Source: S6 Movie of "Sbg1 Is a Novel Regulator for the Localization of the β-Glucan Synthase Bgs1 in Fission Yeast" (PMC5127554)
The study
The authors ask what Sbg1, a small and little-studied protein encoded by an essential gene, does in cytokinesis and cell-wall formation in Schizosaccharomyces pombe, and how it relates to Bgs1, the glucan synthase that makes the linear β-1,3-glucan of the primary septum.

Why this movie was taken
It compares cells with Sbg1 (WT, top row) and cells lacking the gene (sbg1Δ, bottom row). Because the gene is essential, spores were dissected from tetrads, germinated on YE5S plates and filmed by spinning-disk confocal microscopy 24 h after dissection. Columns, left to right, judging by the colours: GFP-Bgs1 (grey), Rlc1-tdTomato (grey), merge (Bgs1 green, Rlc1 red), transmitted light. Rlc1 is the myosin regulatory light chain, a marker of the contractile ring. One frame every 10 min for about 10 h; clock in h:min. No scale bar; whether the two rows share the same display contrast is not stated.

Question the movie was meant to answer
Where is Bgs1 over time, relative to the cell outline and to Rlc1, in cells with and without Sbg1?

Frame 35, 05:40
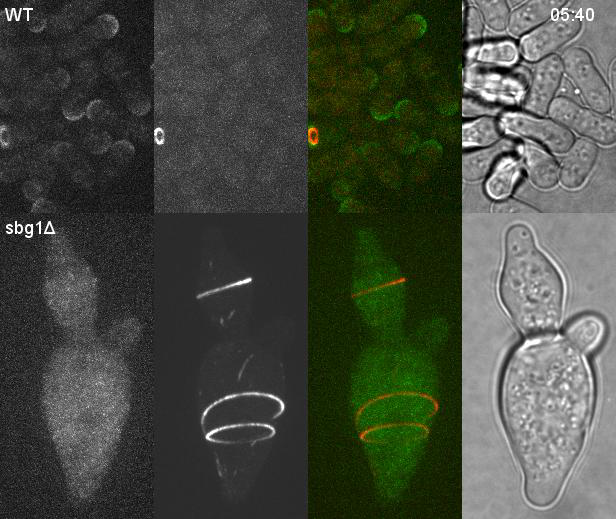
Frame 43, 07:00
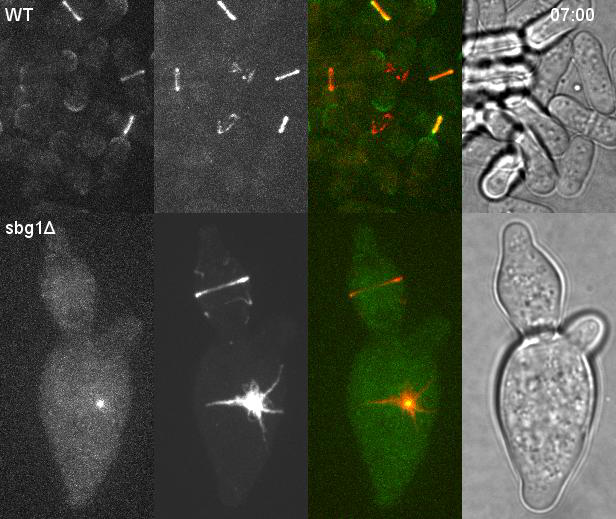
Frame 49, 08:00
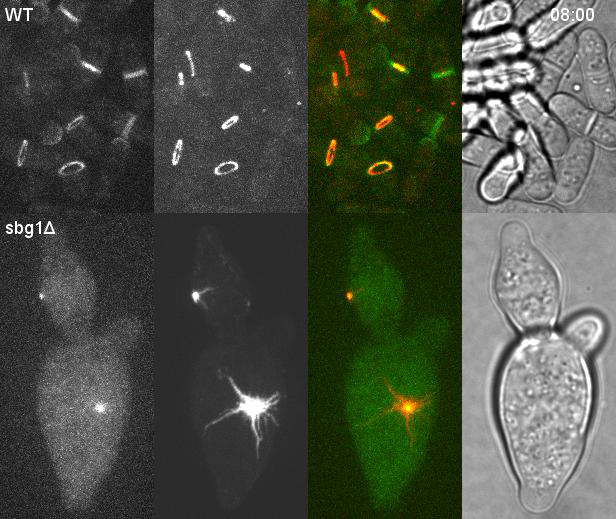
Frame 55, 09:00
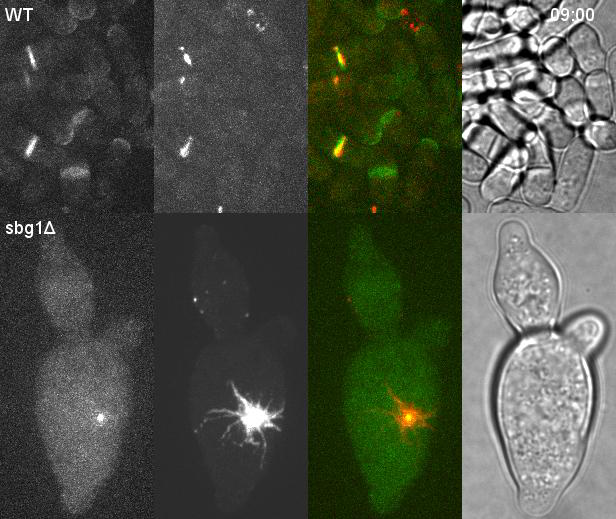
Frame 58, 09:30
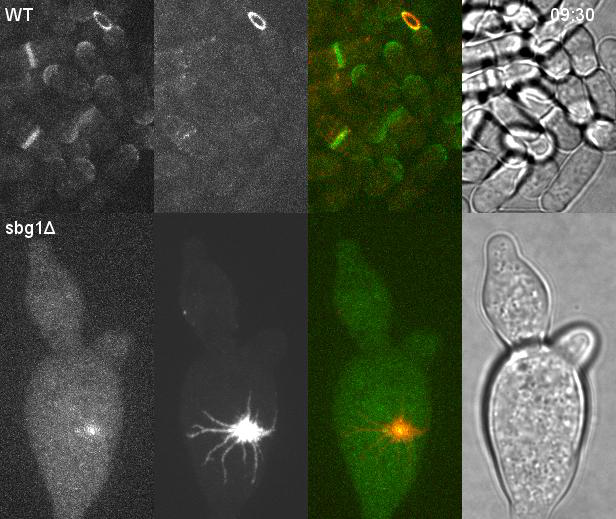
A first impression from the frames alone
A wild-type ring appears to stay open for well over two hours, almost bare of Bgs1, then closes after Bgs1 arrives. Frames: Rlc1 specks at 06:10 become a short bar by 06:30. A bar occupies the same place at 06:50, 07:00, 07:20, 07:40 and 08:00 with little Bgs1. Bgs1 is clear by about 08:30, the bar is a compact spot at 08:50-09:00, and it is gone by 09:20. This is far slower than its neighbours and does not fit the 40-90 min range in my summary. Inference: ring closure may wait for Bgs1 even when Sbg1 is present, which would make this a natural wild-type counterpart of the stalled mutant rings. Crowding pressure or poor access to synthase delivery could cause the delay. It also warns that ring persistence alone is not specific to sbg1Δ. Caveats: one cell, stacked cells, possible focus effects.

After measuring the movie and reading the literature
One crowded normal cell closed its ring slowly
In a pile of normal fission yeast cells, 1 of 16 measured division rings took about three hours to close instead of one to two; it had not waited for the wall-building enzyme Bgs1, which came on time, and the strong Bgs1 seen late belonged to a second ring beside it.

What cannot be said comes first. There is one slow ring, 1 of 16 measured in the wild-type row, no z-stack, and no support for Bgs1 or crowding as its cause.

Fission yeast divides by closing an actomyosin ring while Bgs1 builds the septum behind it. The first reader saw a wild-type ring that seemed to stay open, almost bare of Bgs1, for over two hours and close once Bgs1 came.

The slow ring exists. Ring A, near the left border in a pile of haloed cells, appears at 06:10 and is followed without a gap to about 09:20, 190-200 min against 70-120 min for 12 clean neighbours. It closes at 0.14-0.20 px/min, depending on threshold, against 0.30 or more (at the 40% threshold) for each of 15 others.

The sequence does not hold. Ring B assembles about 20 px away at 07:40-07:50, gains strong Bgs1 at 08:20-08:40 and closes normally. The strong Bgs1 at 08:30 is mainly B's. Ring A was never waiting: Bgs1 came about 20 min after assembly, as elsewhere, and the ring shrank steadily from then.

Is A short of Bgs1? Its peak Bgs1 is the lowest of 16. I first took this for the cause. A common test of all rings went against that. Bgs1/Rlc1 is 0.45 in A but 0.50-0.66 in T70, T21, T57 and B, which close at 0.33-0.75 px/min. The ratio falls with the bright-halo contrast of piled cells (Spearman -0.79; -0.75 without A), so much of the weak green is probably light loss. Rate follows neither ratio (0.11) nor halo (-0.01). It does follow absolute peak Bgs1 (0.65 without A, n=15), and less strongly peak Rlc1 (0.48), so a role for amount is not excluded, only unproven. Rings B, T23 and T57, as haloed as A or nearly so, close at 0.30-0.45 px/min, which speaks against crowding alone.

It does not repeat: 0 of 6 wild-type rings in S7 are slow, though that colony is hardly piled.

The nearest published case is the bgs1 mutant cps1-191, which closes about three times slower; the resemblance is in speed, not in a shown cause. The wall-stress checkpoint delays onset, not rate, unlike ring A. In the text passages, figures and supplements I opened the source paper shows no such ring; it reports 45 +/- 8 min for liquid-grown wild type and 663 +/- 173 min for the deletion. Ring A closes fully, so it is no counterpart of a stalled mutant ring. Its use is a caution: two neighbouring rings can pass for one, and Bgs1 brightness in piled cells should not be compared without depth correction.

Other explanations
1. Ring waits for late Bgs1 (the reader's reading). Against: Bgs1 seen from f40-41 and shrinkage begins about then. 4%.
2. Ring A itself is two successive rings. Against: unbroken monotone track. Cannot be closed without the z-stack. 5%.
3. Bgs1 shortage slows closure. For: lowest peak Bgs1 of 16; rate rises with peak Bgs1; mutants do this. Against: four rings with nearly as low a ratio (T70, T21, T57, B) close at normal or faster rates; rate unrelated to ratio. 12%.
4. Crowding or compression slows closure. For: A lies in the pile. Against: rate unrelated to halo; B, T23 and T57, with about the same halo (transmitted SD 75, 75, 67 against 77), close at 0.45, 0.30, 0.37 px/min. The halo is only a proxy for pressure. 15%.
5. Unwell cell or natural outlier, cause unknown. For: 1 of 16, Rlc1 dim as well. Not testable here. About 60%.
6. Optical dimming. Explains most of the low green, not the slow shrinkage.
7. Bleaching or phototoxicity for the whole field. Against: neighbours at the same clock normal. Below 5%.
8. Wall-stress checkpoint. Reported to delay onset, not rate; A shows the opposite. Below 5%.

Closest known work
Nearest: PMC5066963 (opened, passages): cps1-191 rings, defective in Bgs1, close in 61.7 +/- 18.6 against 21.2 +/- 2.2 min at 34 C. Same: slow, complete or nearly complete closure. Differs: mutant population; in ring A a Bgs1 cause is not shown. 
PMC4489101 (opened, passages): slow constriction in cps1-191, slower septum formation in the cdc15 SH3 mutant; mutants. 
PMC8706178 (opened, passages): echinocandins slow septation in wild type; drug. 
PMC7661037 (opened, passages): wall stress delays onset, not rate. 
PMC5127554 (source, opened). PMC3419747 (abstract only): rings collapse under stress; A closes. 
Left as new: only one unexplained slow ring in one unmanipulated wild-type cell. No paper on crowded wild-type fission yeast with slow closure came up in two searches, a thin search.

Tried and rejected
My own first reading, that low Bgs1 in a squeezed cell slows closure, lost support in a check: four rings with ratios 0.50-0.66 close at 0.33-0.75 px/min, and rate is unrelated to ratio or halo. 
The first ratio comparison (0.37 against 0.68-1.27) left out T21, B and T57 and used another window; with them the gap closes to 0.45 against 0.50. 
Automatic linking merged A with B; hand-set waypoints used for both. Fits that failed: T21 and B in a check, S7T20 in a check. T21 at 0.75 px/min is doubtful. 
The size of the slowdown depends on threshold: 0.14-0.20 px/min. 
Rejected: black clipping, gross defocus by bar width (weak test). Transmitted light too blurred to outline cell A.

